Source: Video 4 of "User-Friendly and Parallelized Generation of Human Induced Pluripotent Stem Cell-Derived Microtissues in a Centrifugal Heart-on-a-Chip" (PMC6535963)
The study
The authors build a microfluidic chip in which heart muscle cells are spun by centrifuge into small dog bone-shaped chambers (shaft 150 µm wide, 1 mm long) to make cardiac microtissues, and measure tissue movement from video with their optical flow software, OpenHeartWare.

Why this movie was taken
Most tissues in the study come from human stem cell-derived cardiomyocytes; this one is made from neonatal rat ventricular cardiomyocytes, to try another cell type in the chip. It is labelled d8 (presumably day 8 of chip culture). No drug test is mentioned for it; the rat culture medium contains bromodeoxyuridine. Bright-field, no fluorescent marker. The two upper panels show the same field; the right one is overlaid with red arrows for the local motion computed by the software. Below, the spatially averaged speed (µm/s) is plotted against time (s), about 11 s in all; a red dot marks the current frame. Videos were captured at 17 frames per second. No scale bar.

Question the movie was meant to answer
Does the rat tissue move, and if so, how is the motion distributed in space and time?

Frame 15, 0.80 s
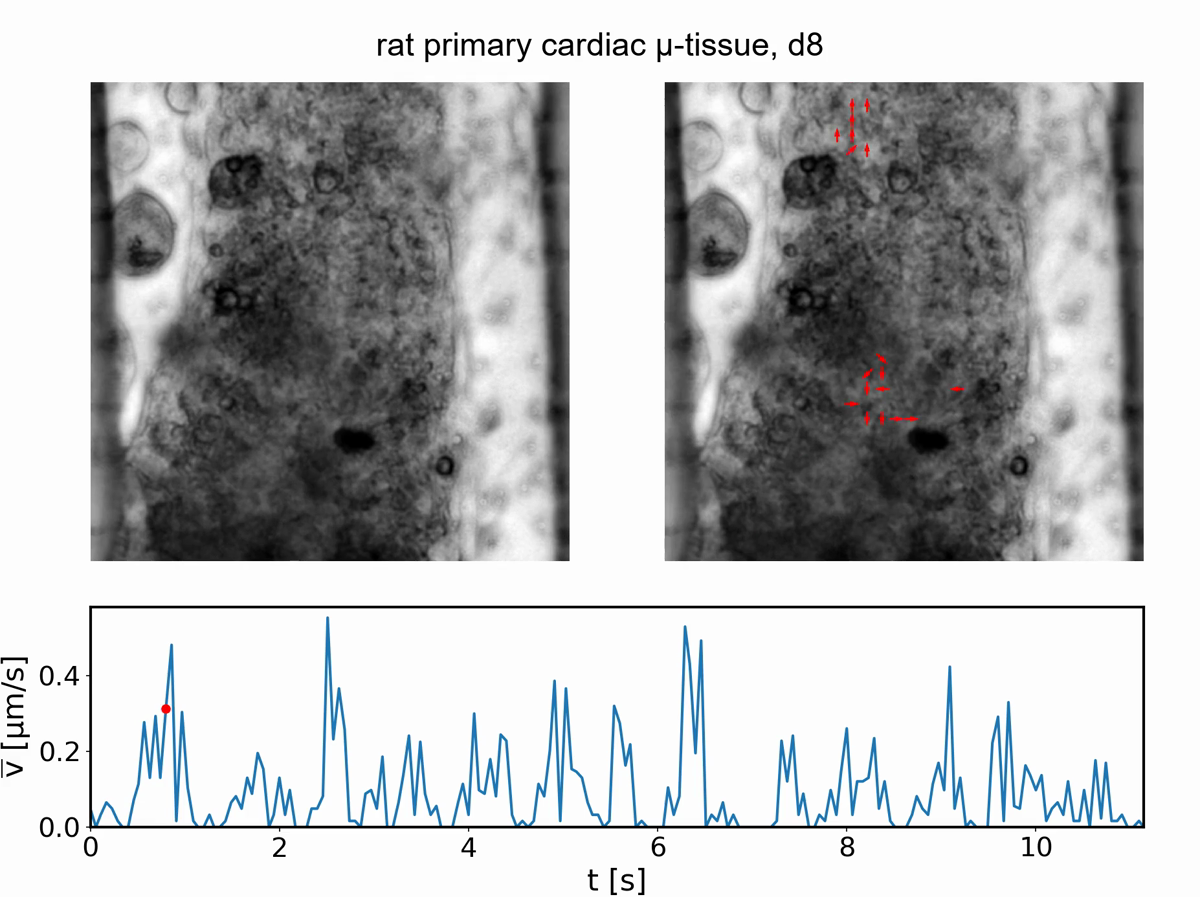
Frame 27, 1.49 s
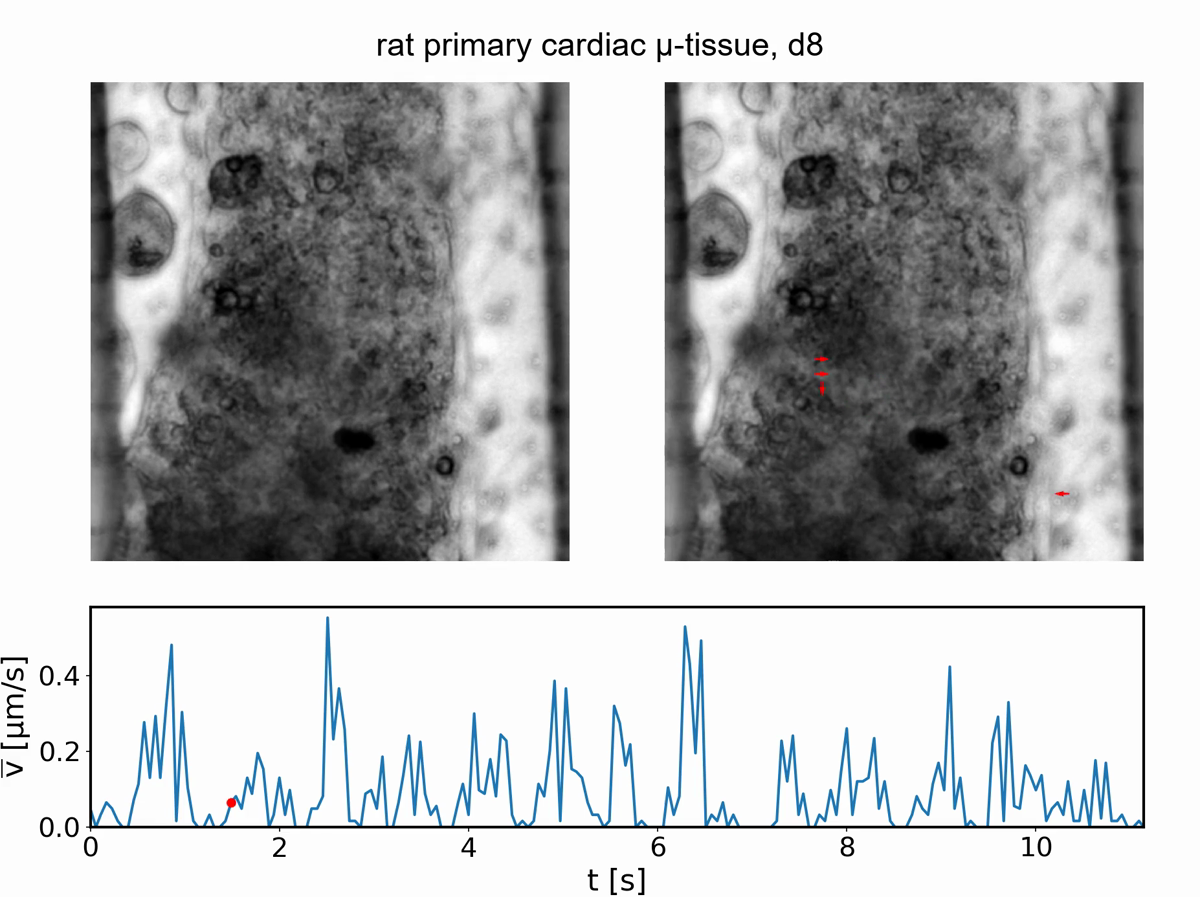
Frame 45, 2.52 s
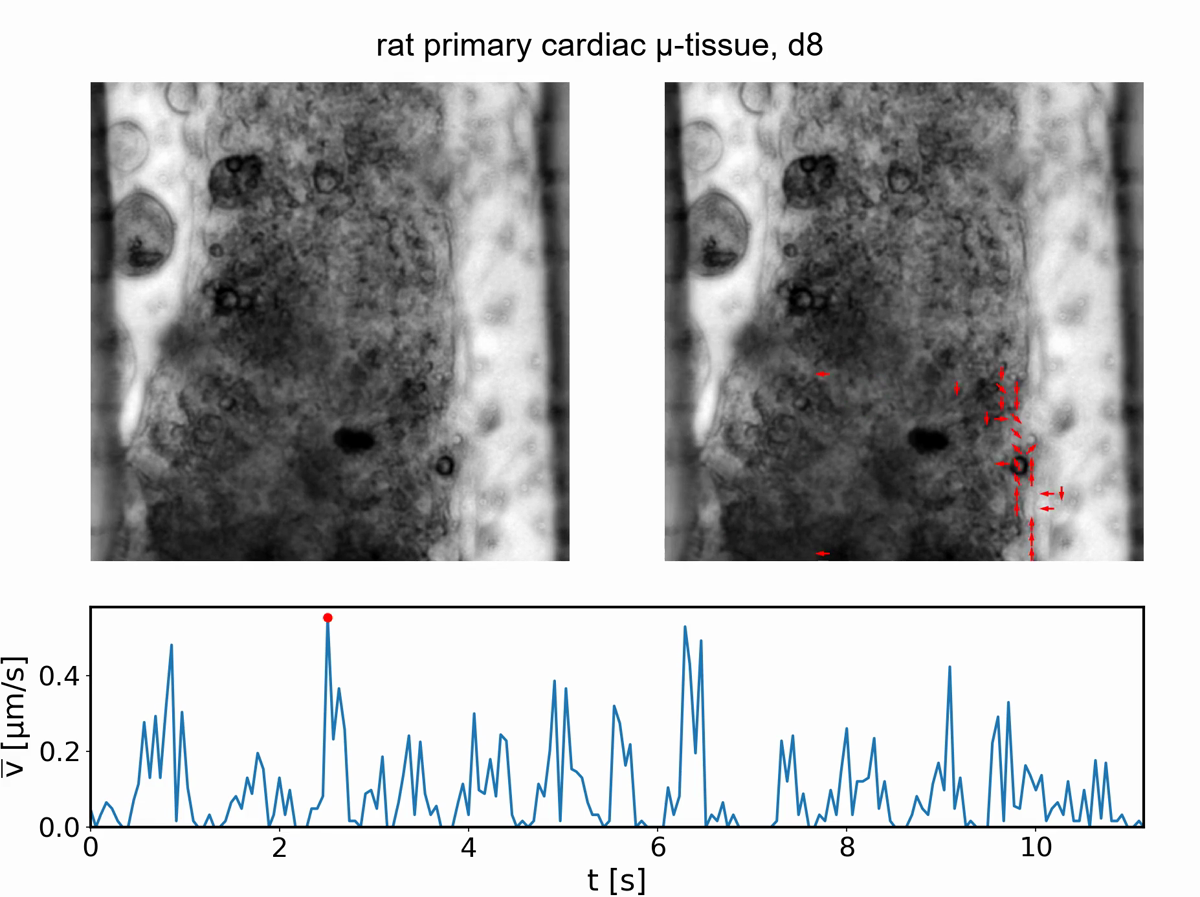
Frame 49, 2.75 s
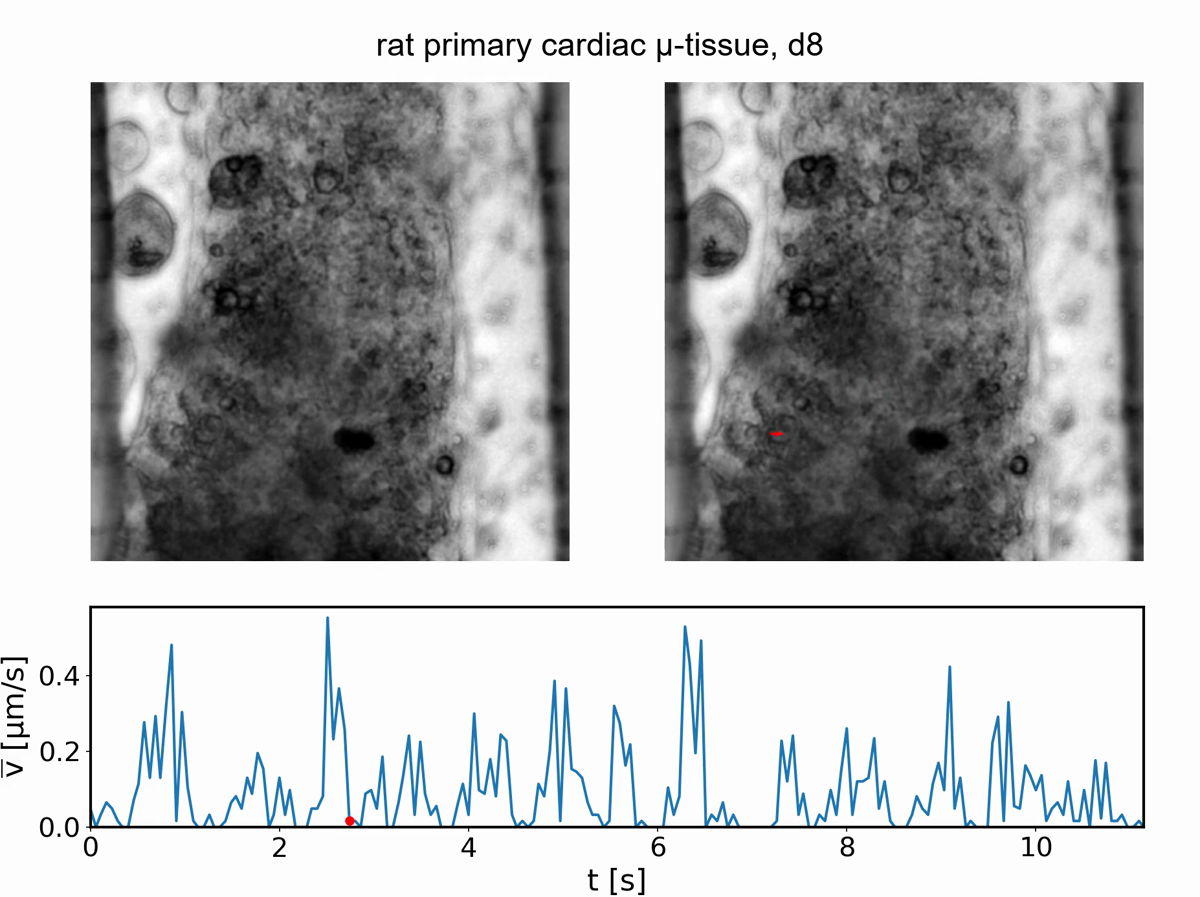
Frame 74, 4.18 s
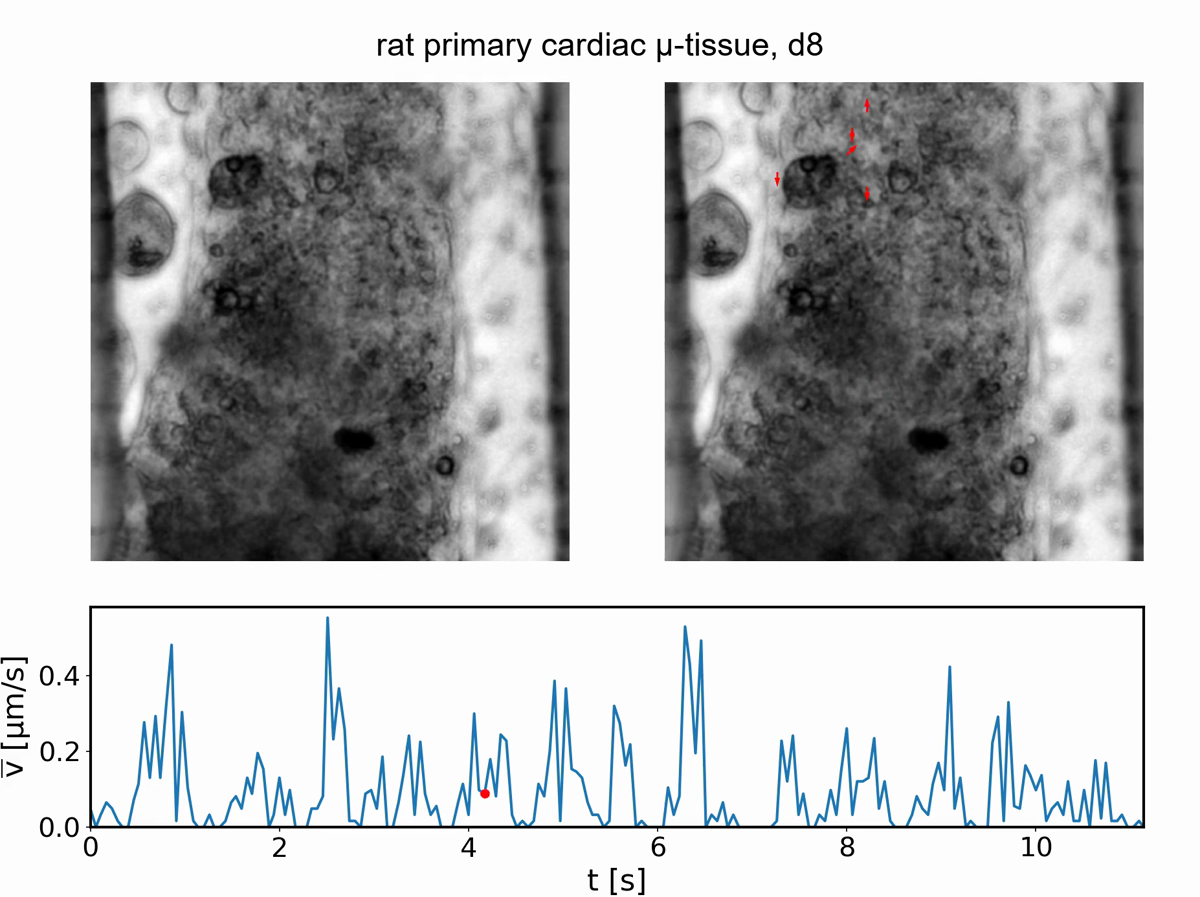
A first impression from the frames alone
Two overlapping contractile groups keep unrelated rhythms, and the slow one is not a simple fraction of the fast one. The core is most displaced at about 0.92, 5.03 and 9.67 s, while the gapward patch beats about every 0.94 s. If the core responded to every fourth or fifth gapward beat through a partial block, it should follow that beat by a fixed delay. It instead falls about 0.2, 0.7 and 0.35 s after the preceding gapward beat. Their vector fields lie side by side and partly overlap, so the groups may be interdigitated or stacked at different depths in the thick strand (inference). Contacting rat myocytes normally synchronize, so this close independence is unusual. Only three full core twitches were recorded.

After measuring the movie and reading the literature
Neighbouring rat heart-muscle groups beat out of step
In one 11-second recording of one day-8 rat heart microtissue, side-by-side and partly overlapping groups of muscle twitch on separate schedules, and the slow group (3 twitches) fired after 3 of about 10 fast-group beats at differing delays, without visibly resetting the fast group.

What could not be tested comes first. This is one 11 s bright-field clip of one rat tissue with three core twitches. There is no second rat movie and no calcium, voltage, depth or staining data. Cause and cell contact are untested.

The two rhythms are real. Displacement measured on the un-annotated panel separated a slow core that twitches at 0.97, 5.04 and 9.73 s from a patch on its gapward side that beats about every 0.96 s. All three core twitches share a deformation pattern, and the software's arrows burst there at the same times. Ten patch beats were found at all ten analysis settings. At none of those ten beats, and at none of eight beats of a third group, did the core exceed 0.27 of a twitch. It is not perfectly still: it shows smaller movements, mostly of opposite sign, that may be passive tugging or imperfect separation.

The groups are mostly neighbours. Their centres lie about 30 displayed pixels apart and their half-maximum areas overlap modestly; a stricter test found only 4 sites moving with both. The first reader missed a third group beating about every 1.4 s; the left side, right edge and top follow further timetables. Three human stem cell-derived tissues, even with motion shrunk to the rat level and noise added, stayed far more unified: one component explains 65-99% there and 31% here.

Does the core answer every fourth or fifth patch beat? Delays of 0.28, 0.69 and 0.40 s exclude a fixed delay if timing error is about a frame, but not a variable one. Random phases would be at least as tightly grouped 40% of the time, so delays alone prove nothing. Better evidence is that the patch was not reset by 3 of 3 core twitches: its next beat came within 0.04 s of schedule. Against this, the second twitch was followed 0.23 s later by a patch beat, so capture there is possible, and the fitted traces have some cross-talk.

The best reading is separately paced, poorly coupled foci, side by side or at different depths; coupling and depth are inferred.

The authors already call rat beating "nonuniform, random" and cite this movie; the figures and supplement opened do not resolve the groups. Independent rhythms before coupling, lapses across fibroblast bridges and asynchronous distant clusters are known. What is left is that "random" partly resolves into recurring local rhythms in neighbouring places: a modest new case. Longer calcium imaging at several depths would decide it.

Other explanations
(1) Every 4th/5th A beat reaches the core with FIXED delay: about 2%. For timing error of 0.06 s or less the observed range has P about 0.002.
(2) The same with VARIABLE, Wenckebach-like delay: about 12%. For: 4 and 5 A beats between twitches; at a timing spread of 0.15 s P is 0.36. Against: delays up to 0.69 s over about 30 px seem long (inference). Not excluded.
(3) Core driven by another visible group: under 5%. Delays after B 0.34, 0.18, 0.69 s; after right edge 0.67, 2.41, 1.49 s; after top 0.19, 0.95, 0.61 s: none constant, three events each. A driver outside the field is untested.
(4) One group plus passive recoil: about 3%. For: small opposite-sign core excursions at 0.69 and 7.44 s, which may be passive tugging or template cross-talk. Against: no core twitch at 10 of 10 A beats.
(5) Noise, drift, compression: under 1% for core, about 2% for A and B, higher for C.

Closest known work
Nearest: PMC6535963 (source; passages opened): same movie, "nonuniform, random". Left as new: its resolution into recurring local rhythms with measured times, and no reset of A by the core in 3 of 3 cases.
PMC7260369 (passages opened): cardiomyocyte clusters on spider-silk coating; distant clusters asynchronous, immediately adjoining ones synchronous. Here adjacent, partly overlapping groups are asynchronous, but their contact is unproven.
PMC517946 (passages opened): two isolated rat myocytes beat independently, then synchronize about 90 min after contact. Here separate on day 8.
PMC3123623 (passages opened): myocytes bridged by fibroblasts lose synchrony for under 30 beats, then recover; an 11 s clip cannot exclude such a lapse.
PMC8178324 (passages opened): joined cardiomyocyte clusters synchronize to a slower rhythm.
PMC8886216 (passages opened): videomicroscopy with regional synchronicity; a method parallel.
PMC4452796 (abstract only): unstable spontaneous activity in rat monolayers.
PMC12666964 (abstract only): clinical parasystole; a loose analogy.

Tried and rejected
First whole-field map used a wrong panel crop; redone. Raw PCA was dominated by slow drift; replaced by drift-filtered ICA and matched filters. A maps at 0.69 and 9.33 s were contaminated by the next core twitch; joint regression was used. A claim that the core is flat between twitches was narrowed after negative excursions to -0.36 were found; overlap was narrowed to "mostly adjacent" after only 4 nodes moved with both. In ICA B's 3.43 s beat changed component, but it appears in all five matched-filter settings. B shows a 3:2 relation to A for about four beats, then slips; not claimed, and it weakens any claim that B and A are wholly independent. No micrometre distances: no scale bar.

